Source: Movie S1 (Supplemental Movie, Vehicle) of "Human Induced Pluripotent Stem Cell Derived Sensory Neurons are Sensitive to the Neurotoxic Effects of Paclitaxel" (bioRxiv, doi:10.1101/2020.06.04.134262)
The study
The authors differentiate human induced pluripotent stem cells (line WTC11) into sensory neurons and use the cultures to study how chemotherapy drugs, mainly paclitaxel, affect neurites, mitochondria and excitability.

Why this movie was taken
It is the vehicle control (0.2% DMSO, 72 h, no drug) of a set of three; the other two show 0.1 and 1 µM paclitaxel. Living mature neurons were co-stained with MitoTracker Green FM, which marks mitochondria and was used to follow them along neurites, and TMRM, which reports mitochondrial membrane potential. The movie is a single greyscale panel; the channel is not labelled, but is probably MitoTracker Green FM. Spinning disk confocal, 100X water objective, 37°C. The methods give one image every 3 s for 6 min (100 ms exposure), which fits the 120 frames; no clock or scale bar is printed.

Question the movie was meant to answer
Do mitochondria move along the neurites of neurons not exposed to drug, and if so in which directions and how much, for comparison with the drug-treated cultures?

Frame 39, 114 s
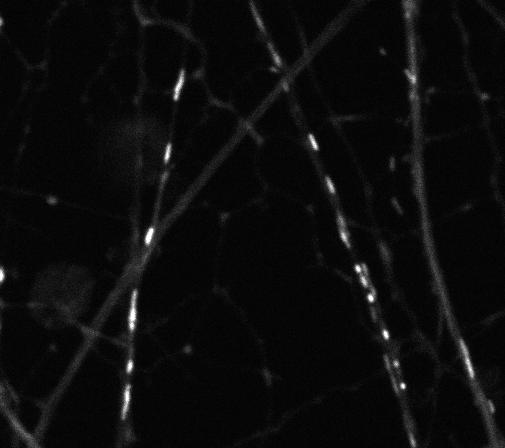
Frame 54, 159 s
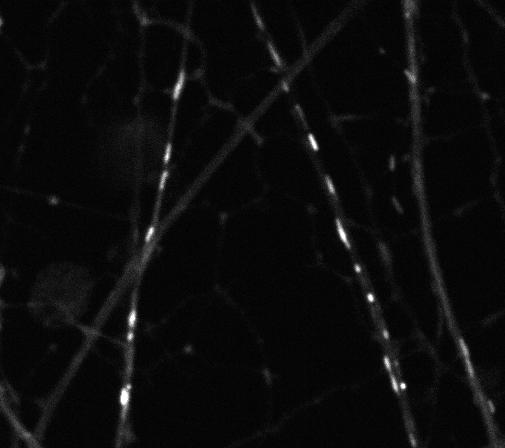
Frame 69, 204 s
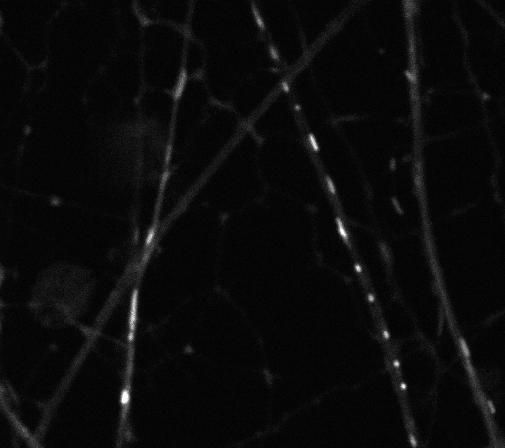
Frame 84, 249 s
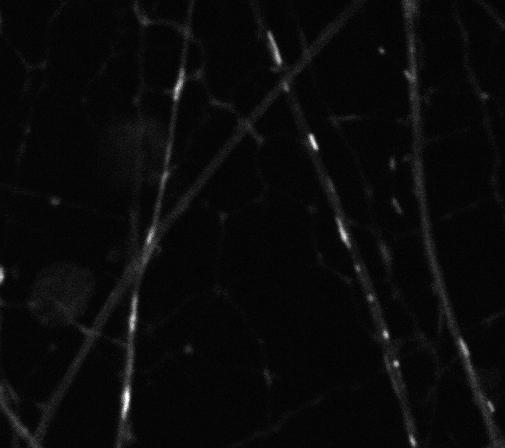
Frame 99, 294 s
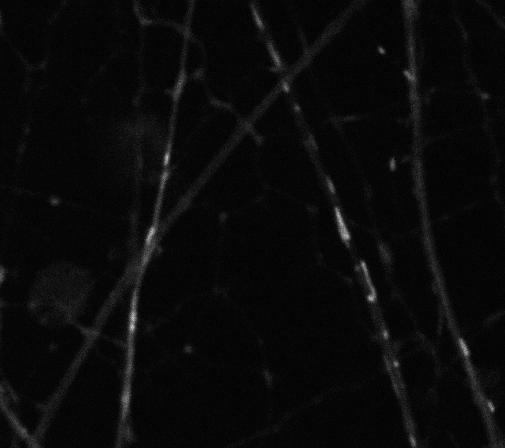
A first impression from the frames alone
Two neighbouring round mitochondria tend to alternate: one holds dye while the other is dim. In the close-ups the dot nearer the crossing is dim and the farther dot bright at 153 and 171 s. The pattern reverses at 183 s, reverses back at 192 s, reverses again at 222 s (near dot bright, far dot dim), and back again at 234 s. Around 132 s the far dot is also dim while the near dot and the rod beside it are bright; by 141 s that rod is gone and the far dot is lit. At 204, 213 and 243 s the two are similar, so the alternation is partial. Released dye being recaptured by the nearest polarised neighbour would produce this passively. A local signal (calcium, ADP, ROS) that depolarises one while sparing the other would be more interesting. The earlier notes treat the flickers as independent; this pair suggests short-range coupling. Few cycles are seen, and I sampled only some frames.

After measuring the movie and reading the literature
Flickering mitochondria: the alternating pair is mostly coincidence
Two neighbouring mitochondria in a nerve fibre do look as if they take turns being bright, but many other pairs in the movie do so as strongly; what is real is that after most sudden dye losses (103 of 144) nearby mitochondria in the same fibre brighten slightly in the same frame, as published before for dye recapture in muscle cells.

What could not be tested comes first. The channel is unlabelled and no second sensor, uncoupler or repeat movie with flicker exists, so the cause of the flicker and any calcium, ADP or ROS signal remain open.

In this control movie many mitochondria lose most of their signal within one 3 s frame and often regain it. The first reader picked two round, stationary mitochondria on the central neurite and proposed that they alternate. Every snapshot quoted is correct. Read at every frame, the alternation weakens. In frames 41-85 the traces are anticorrelated (r about -0.4, p about 0.03, weaker from frame 48), but over the whole movie r is near zero and frame-to-frame changes are uncorrelated. Nor is the pair unusual: one in eight windows of near pairs, and one in ten of pairs on different neurites that presumably cannot share dye, are as anticorrelated. By the reader's own refutation test, the special pair fails.

The mechanism the reader suggested does show, more diffusely. In 103 of 144 sudden losses, other mitochondria 12-60 px away on the same neurite gain in that same frame (48% expected; no time shift of 112 matches the mean); so do 20 of 22 frequently flickering spots. The gain is absent on other neurites, grows with the loss and reverses on refilling. When rods empty, shaft and neighbouring dots visibly brighten. Release and recapture of dye predicts this, but the two dots gain only 11-17% of what the other loses, too little to make them alternate.

Some measurements do not fit neatly. On the left neurite the 35-60 px neighbours gain in only 8 of 20 events; the right neurite is inconclusive (4/7); and simultaneous losses at 60-120 px are rarer than chance (3 against 9), while at 12-60 px they are at chance (8 against 8.3). So timing looks independent at the pair's distance, and no firm range can be given.

The two paclitaxel movies show no comparable losses at 57 and 46 spots, though injected losses were recovered. This cannot be assigned to the drug: control spots also fade to 32%, against 75-80%, so light dose, dye or channel may differ.

The source paper reports only movement and mean intensities. The nearest paper opened, PMC4244163, already describes depolarisations paralleled by simultaneous repolarisation of adjacent domains, with dye uptake proposed; neuronal flicker and dye release are known too. What is left is a count in one human neurite movie. The practical lesson is that dye traces of close neighbours are not independent; the alternating pair is not a finding.

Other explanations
1) Specific A-B coupling by a local signal (Ca2+, ADP, ROS): about 6%. For: r -0.42 in one window; fewer co-drops than chance at 60-120 px (but A and B are about 33 px apart, where co-drops are at chance). Against: absent over the whole movie and in frame-to-frame changes; ordinary among pairs. The needed test, a calcium, pH or ROS sensor beside the dye, cannot be run. Spreading ROS would predict excess co-drops; none found at 12-60 px (8 against 8.3).
2) Dye exchange alone drives the alternation: about 10%. For: exchange is real. Against: the partner gains only 11-17% of the loss, and the gain is not significant for this pair.
3) Imaging artefact (drift, splice, codec, saturation): <5%. Drift <=0.6 px; selected organelles change while others do not; no drops in the other two files; the effect persists after frame 70 (+5.4). Saturation blunts peaks until about frame 81. Small local focus changes were not tested separately.
4) Mitochondria moving in and out: unlikely for A and B, which stay in place; a long side rod vanishes at frame 45 and a similar one reappears in place at frame 87. Movement could contribute to some pooled events on the left neurite; these were not inspected one by one.
5) Light damage as the cause of the flicker: plausible, untested. Spots keep 32% of their intensity by the end, against 75% and 80% in the other movies. This is a cause of the flicker, compatible with the best explanation.

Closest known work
Nearest: PMC4244163 (opened by passages), TMRM-loaded mouse myotubes under controlled illumination. It states that depolarisations were typically paralleled by simultaneous repolarisations or hyperpolarisations in adjacent flickering domains, suggesting that released TMRM is taken up nearby. Same: observation and passive explanation. Differs: muscle, epifluorescence, no neurite geometry or distance curve in the passages read. Left as new: only a count in a human sensory neurite (103/144 events, one movie).
PMC3587568 (opened by passages): TMRM in cultured rat hippocampal neurons; single mitochondria fluctuate at 50-500 nM; FCCP releases dye into adjacent cytosol. Same: neuronal flicker and dye release. Differs: no neighbour gain per flicker in the passages read.
PMC3228761 (opened by passages): astrocytes; single-mitochondrion transients coincide with depolarisation; abstract says neighbours are not altered.
Not opened, abstracts only: PMC9146742, photon-stress TMRM flicker modelled stochastically; PMC2813265 and PMC7519669, ROS-induced ROS release synchronising neighbours, the opposite sign to alternation; PMC4802380, redox and pH signals in axonal mitochondria.

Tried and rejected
Drift, saturation and frame-difference checks; aperture, window and lag changes; neighbour-versus-distant correlations in all movies (main-movie detrended correlations show no distance trend, mean 0.00-0.02 when near, which speaks against any strong alternation; changes are only slightly negative, -0.15 at 8-20 px; drug-movie correlations are dominated by slow trends and not used); single-pair event responses among five dots (only A to C reached p 0.03-0.04, out of 40 uncorrected tests); total lost-versus-gained balance (r -0.44), set aside because movement also gives it; pooled response thinned, clipped, split by time and loss size, and with rises (rises at 60-120 px not significant, p 0.14); without A and B, and injected drops; per-event counts, per-neurite splits, local-time nulls and co-drops.

